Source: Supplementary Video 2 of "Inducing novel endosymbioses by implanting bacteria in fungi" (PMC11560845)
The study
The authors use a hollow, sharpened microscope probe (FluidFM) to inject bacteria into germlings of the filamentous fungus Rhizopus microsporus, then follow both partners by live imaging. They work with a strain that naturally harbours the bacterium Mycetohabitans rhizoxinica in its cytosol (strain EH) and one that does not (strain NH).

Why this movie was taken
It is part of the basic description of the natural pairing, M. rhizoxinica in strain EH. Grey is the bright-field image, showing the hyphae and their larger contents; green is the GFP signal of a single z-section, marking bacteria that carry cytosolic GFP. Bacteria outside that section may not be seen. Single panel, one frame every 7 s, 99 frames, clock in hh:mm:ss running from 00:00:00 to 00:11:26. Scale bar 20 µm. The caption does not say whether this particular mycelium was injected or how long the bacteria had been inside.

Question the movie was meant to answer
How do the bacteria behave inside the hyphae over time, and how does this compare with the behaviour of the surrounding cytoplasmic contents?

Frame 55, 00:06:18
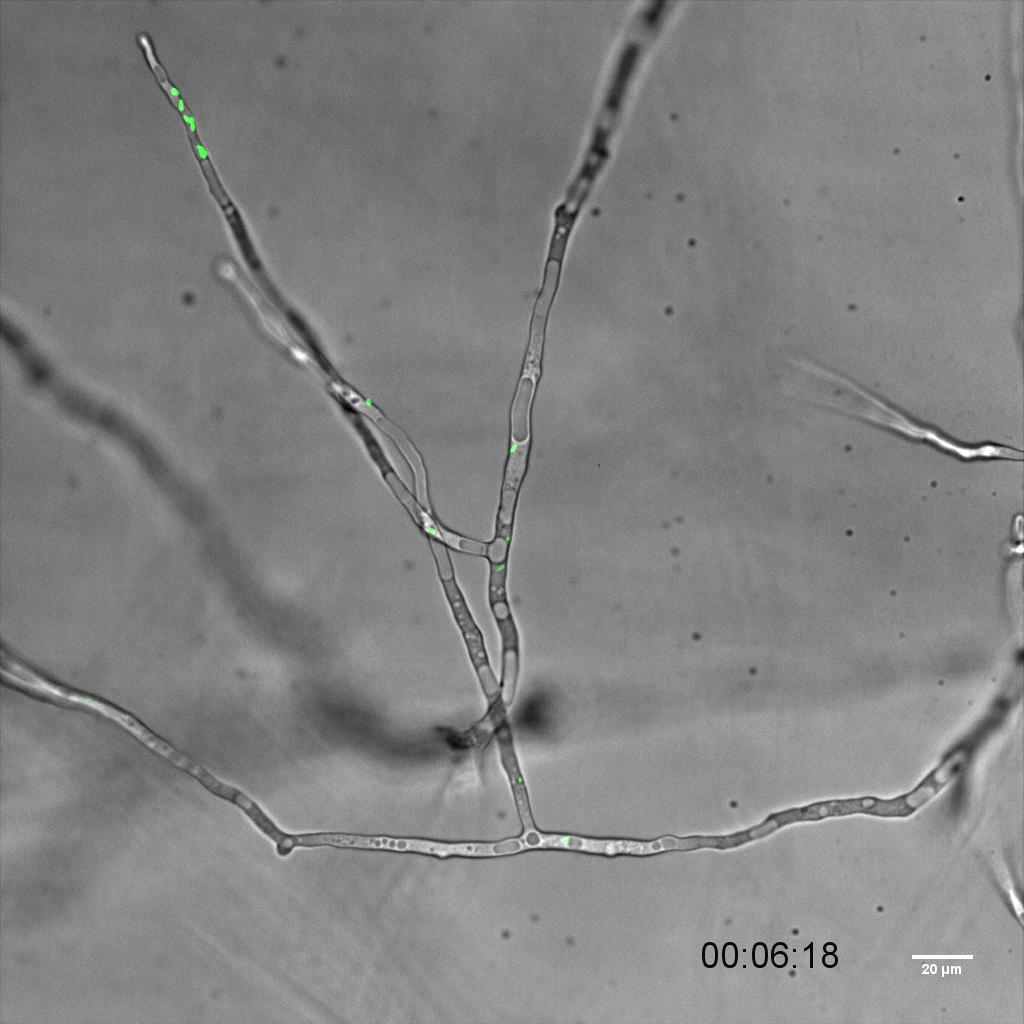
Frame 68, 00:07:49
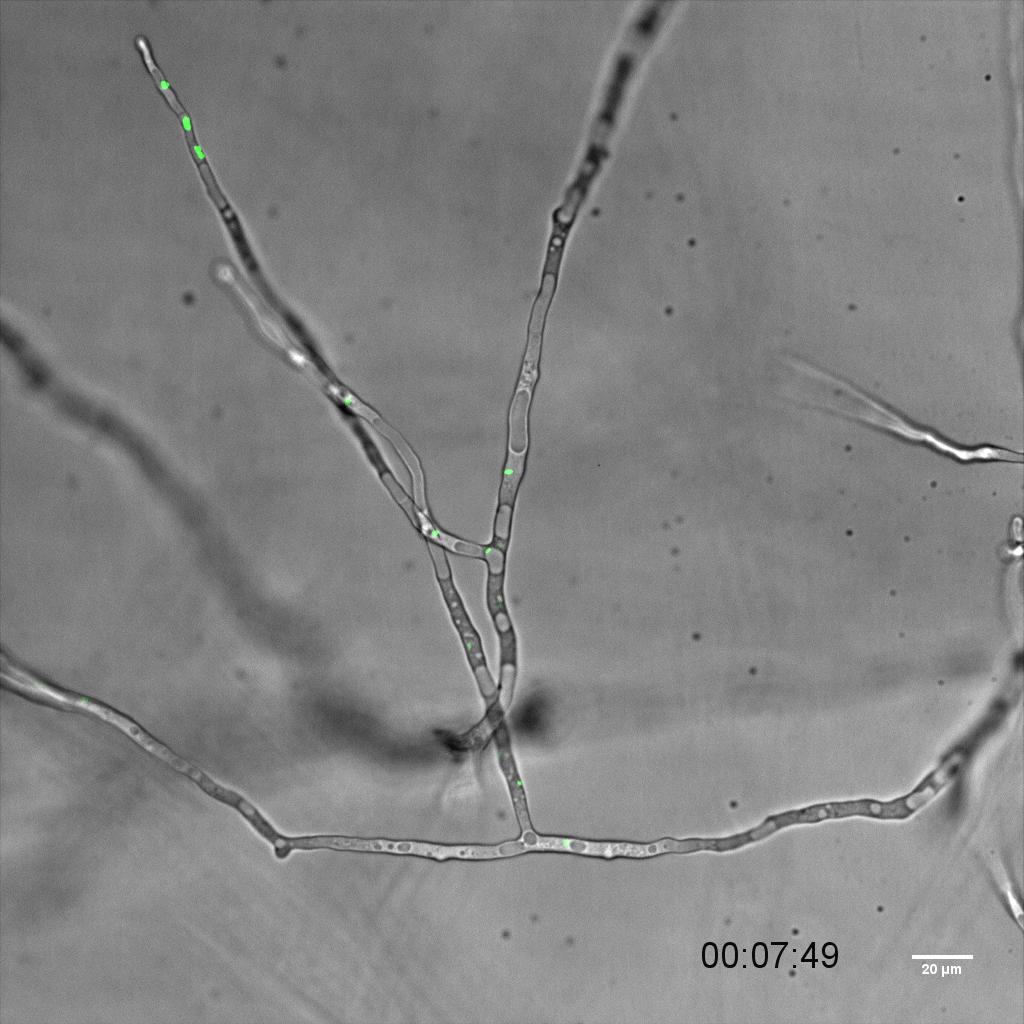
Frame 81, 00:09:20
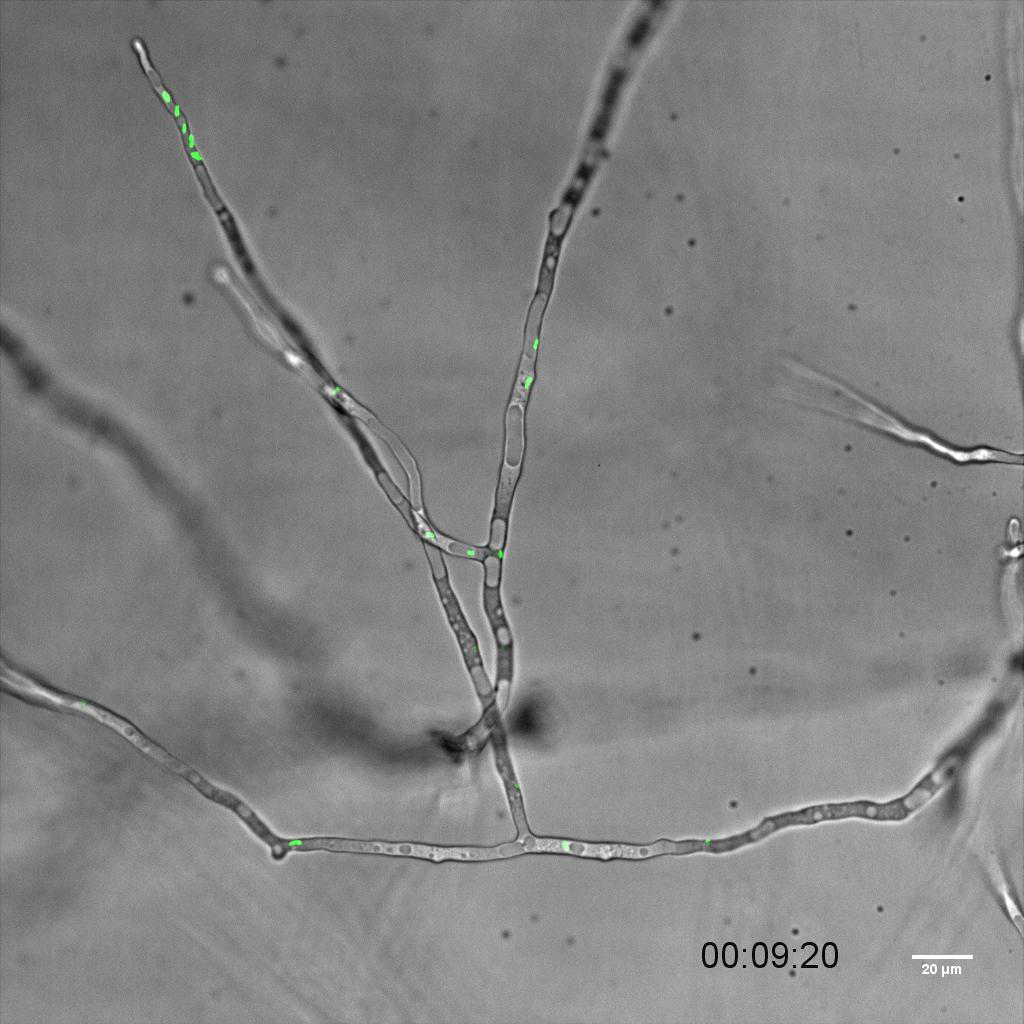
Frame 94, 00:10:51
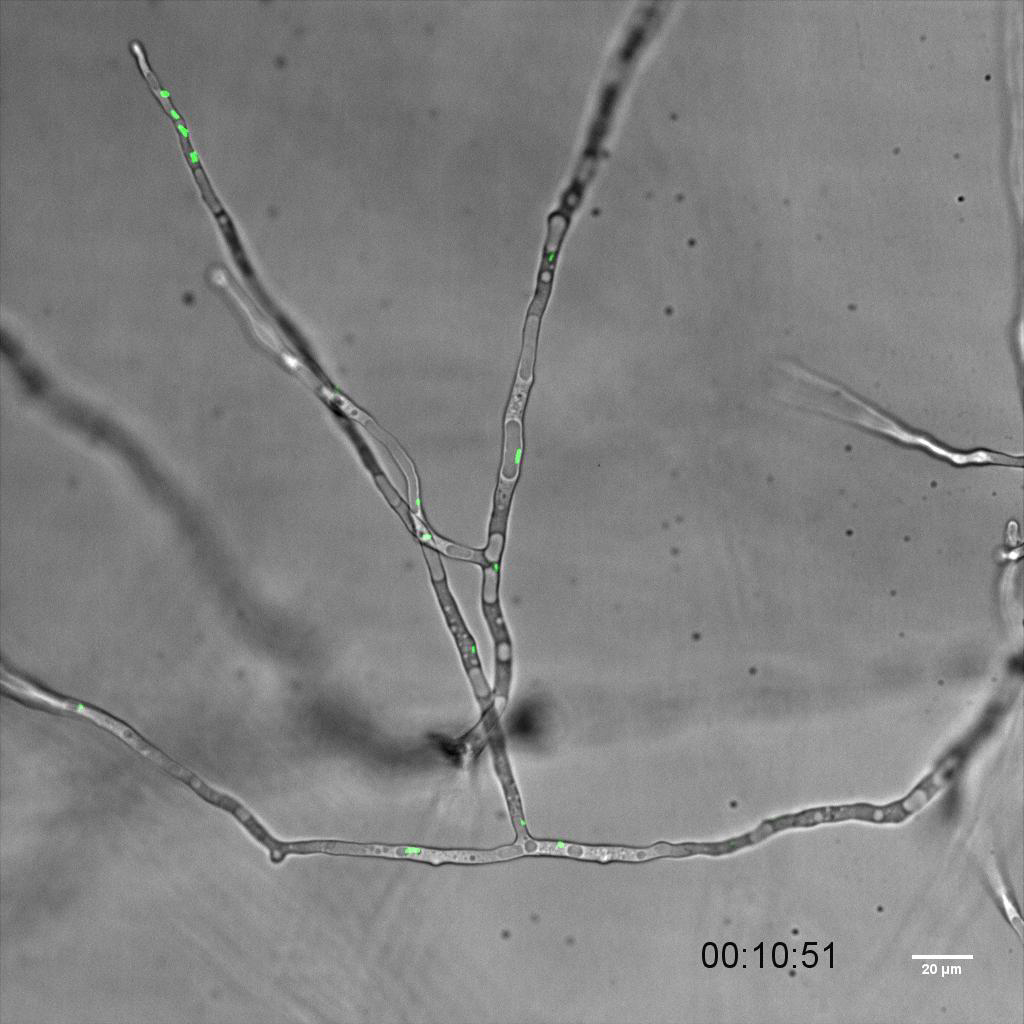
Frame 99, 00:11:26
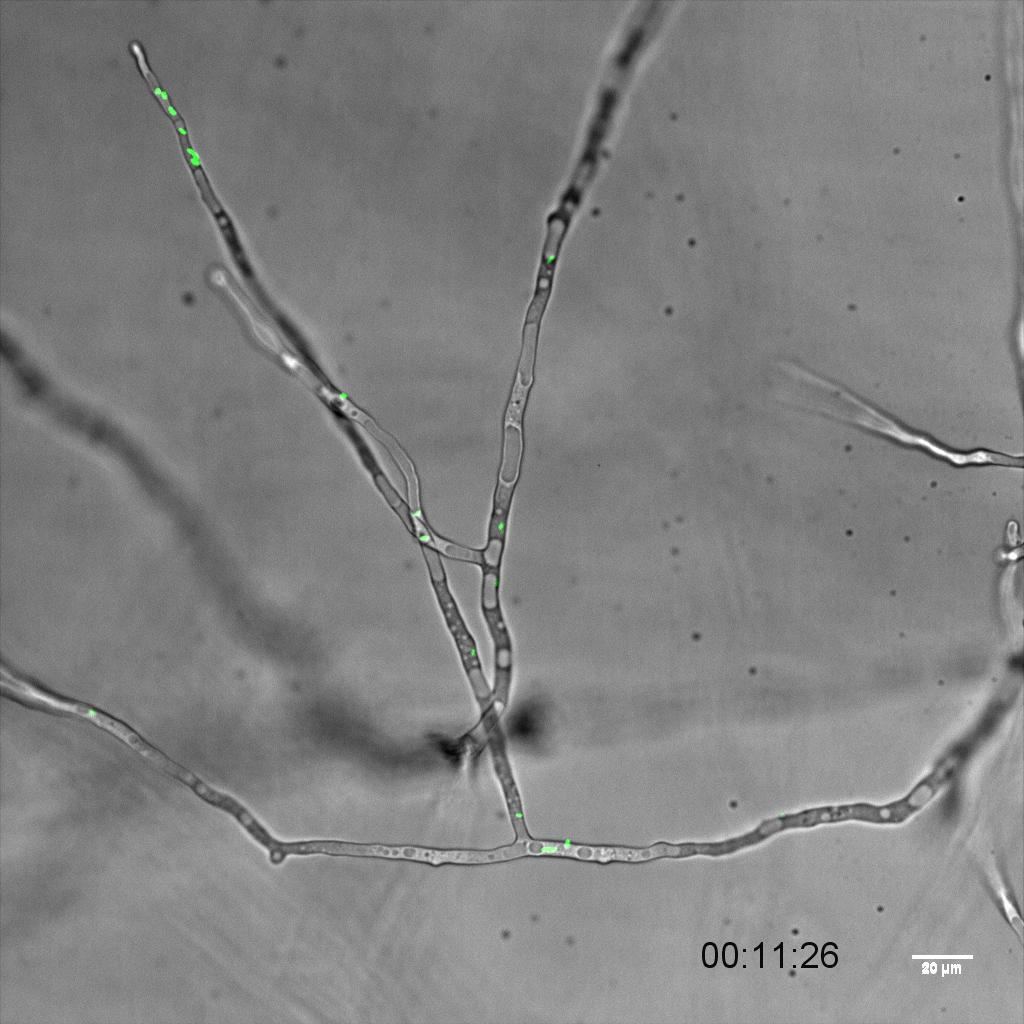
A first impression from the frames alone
One bacterium travels about 165 µm in a sustained one-way journey past nearly still vacuoles. Seen: an elongated GFP signal first clear at about 08:03 moves net one way until the end, in bouts of roughly 0.6-2.4 µm/s with a near-stall and one short slip back, while neighbouring vacuoles move only a few micrometres. Inference: such persistence contrasts with the back-and-forth bacteria of the main hypha, so direction may be set by local track polarity or by the number of engaged motors. It would let one bacterium cross many hyphal diameters within minutes. Identity is linked across 7 s gaps, but few other signals lie nearby.

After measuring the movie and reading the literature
A bacterium's long one-way ride through a hypha
One bacterium living inside a fungus travelled about 164 micrometres along a hypha in under three and a half minutes while the vacuoles around it shifted by at most five, so it was not simply carried by the flow of the cell contents.

What could not be tested comes first: this movie has no marker for microtubules or motors, no inhibitor in this hypha, and only one bacterium that travels far there. The claim is therefore about one track.

Bacteria in the cytosol of Rhizopus must spread through a long mycelium to reach sites of spore formation. One GFP-marked rod does cover a striking distance: 163.6 µm net in 203 s, from the left arm, round the bend and past the foot of the stem, at 0.81 µm/s on average and up to 2.3 µm/s. Of its 29 steps, 27 go one way. It nearly stalls once and slips back 4.3 µm once. Only one mover is detected on the middle of the route in each frame, so joining several bacteria is unlikely, though frame 76 is dim and the rod may be an undivided pair.

The surrounding contents do not carry it. Vacuole windows shift by at most 4.8 µm over the same time, mostly in the same direction. To look for a faster stream I compared texture in three lanes across the hypha. All peak at zero shift; an artificial stream at the traveller's speed is recovered at a quarter of the texture's strength, and two real lanes show nothing like it. The third shows a weak value in the opposite direction. A faint stream remains possible but unlikely.

Active transport is the best reading. In the dynein-inhibitor movie, newly occupied bacterial area falls about ninefold and partly recovers, but that is one set of germlings, with less movement than the DMSO group from the start. Motor, track and attachment are inferred.

The contrast with the main hypha does not hold up. Successive fast steps keep direction in 17 of 18 pairs for the traveller and 29 of 35 in the main hypha, a difference that chance explains (p = 0.40). A 64 µm run there is partly flow, which moves 16-20 µm the same way, but a later run of 27 µm goes against it. Video 8 shows a run of about 57 µm in the other host strain.

The paper already says these bacteria outpace the flow in both directions and proposes microtubule motors. Fungal endosomes are cited at up to 90 µm. What is left is a measurement: one symbiont can cross more than 160 µm in minutes. Why it kept its direction is open.

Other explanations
1) Bulk flow: contents shift up to 4.8 µm, same direction, versus 164 µm. Under 2%.
2) A thin fast stream: not seen in 2 of 3 lanes at a strength the test detects, weak and opposite in the third; the stall and slip also speak against it. Granules too sparse or faint could escape, and the parked bacteria may be anchored at the wall, so they are poor tracers. About 5%.
3) Track joined from several bacteria: one mover per frame, but 7 s gaps, a single z-section and a dim frame 76. About 3%.
4) The bacterium's own motility (surface or actin-driven): not tested in this movie; the drug effect argues against it, without ruling out general toxicity. About 5%.
5) Stage drift: measured and removed. Excluded.
Separate question, why one direction: an ordinary two-way mover that by chance kept direction is enough, since its persistence is not distinguishable from the main hypha's. Local track polarity or motor number remain possible and untested.

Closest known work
Nearest: PMC11560845 (source; passages and captions read): same movie, same faster-than-flow movement and proposed mechanism. Left as new: the measured length, speed and step persistence of one track.
PMC4205857 (opened, passages): cites fungal endosomes travelling up to 90 µm on microtubules in Ustilago maydis; same kind of long-range hyphal transport, but an organelle.
PMC4148197 (opened, passages): kinesin-3 and dynein move endosomes both ways; hopping between anti-polar microtubules reverses them; bears on persistence, not on bacteria.
PMC12229497 (opened, passages): Orientia tsutsugamushi uses ScaC and BICD adaptors for dynein; purified complexes move 0.9-1.3 µm/s with runs of 6.2-8.7 µm; similar speed, but animal cells and a molecular assay.
PMC4166002 (opened, keyword search): entry of this bacterium into the fungus; no passage on movement inside hyphae found.
PMC9882315 (not opened; abstract): Woronin bodies hitchhike on endosomes.

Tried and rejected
Persistence special to this hypha: not supported (17 of 18 against 29 of 35, p = 0.40). Main-hypha run of 64 µm (51.8 to 116.0 µm, frames 3-18) as a clean example of active transport: narrowed, because a wider flow search gives 16-20 µm of flow the same way in that time, up to about a third of it. The earlier flow measure could not follow more than 0.19 µm/s and understated it. Better examples there are 107 to 134 µm (frames 86-90), against a flow of -1.3 µm, and 128 to 106 µm (frames 73-76), with a flow of only -0.7 µm.
Automatic linking gives 171 µm for the traveller and 57 µm for the longest main-hypha span; Video 8 gives 98 µm, possibly a linking error in a crowded hypha. The traveller is thus the longest found, but the main-hypha path is only about 159 µm.
Release from the parked spot: rejected. Vacuoles as general brakes: the slip coincides with vacuoles, but others are passed at 0.8-2.3 µm/s. Video 3 kymograph: crowded, sample shifts until about frame 80. E. coli control: intervals too long. Title and abstract searches found no closer report.

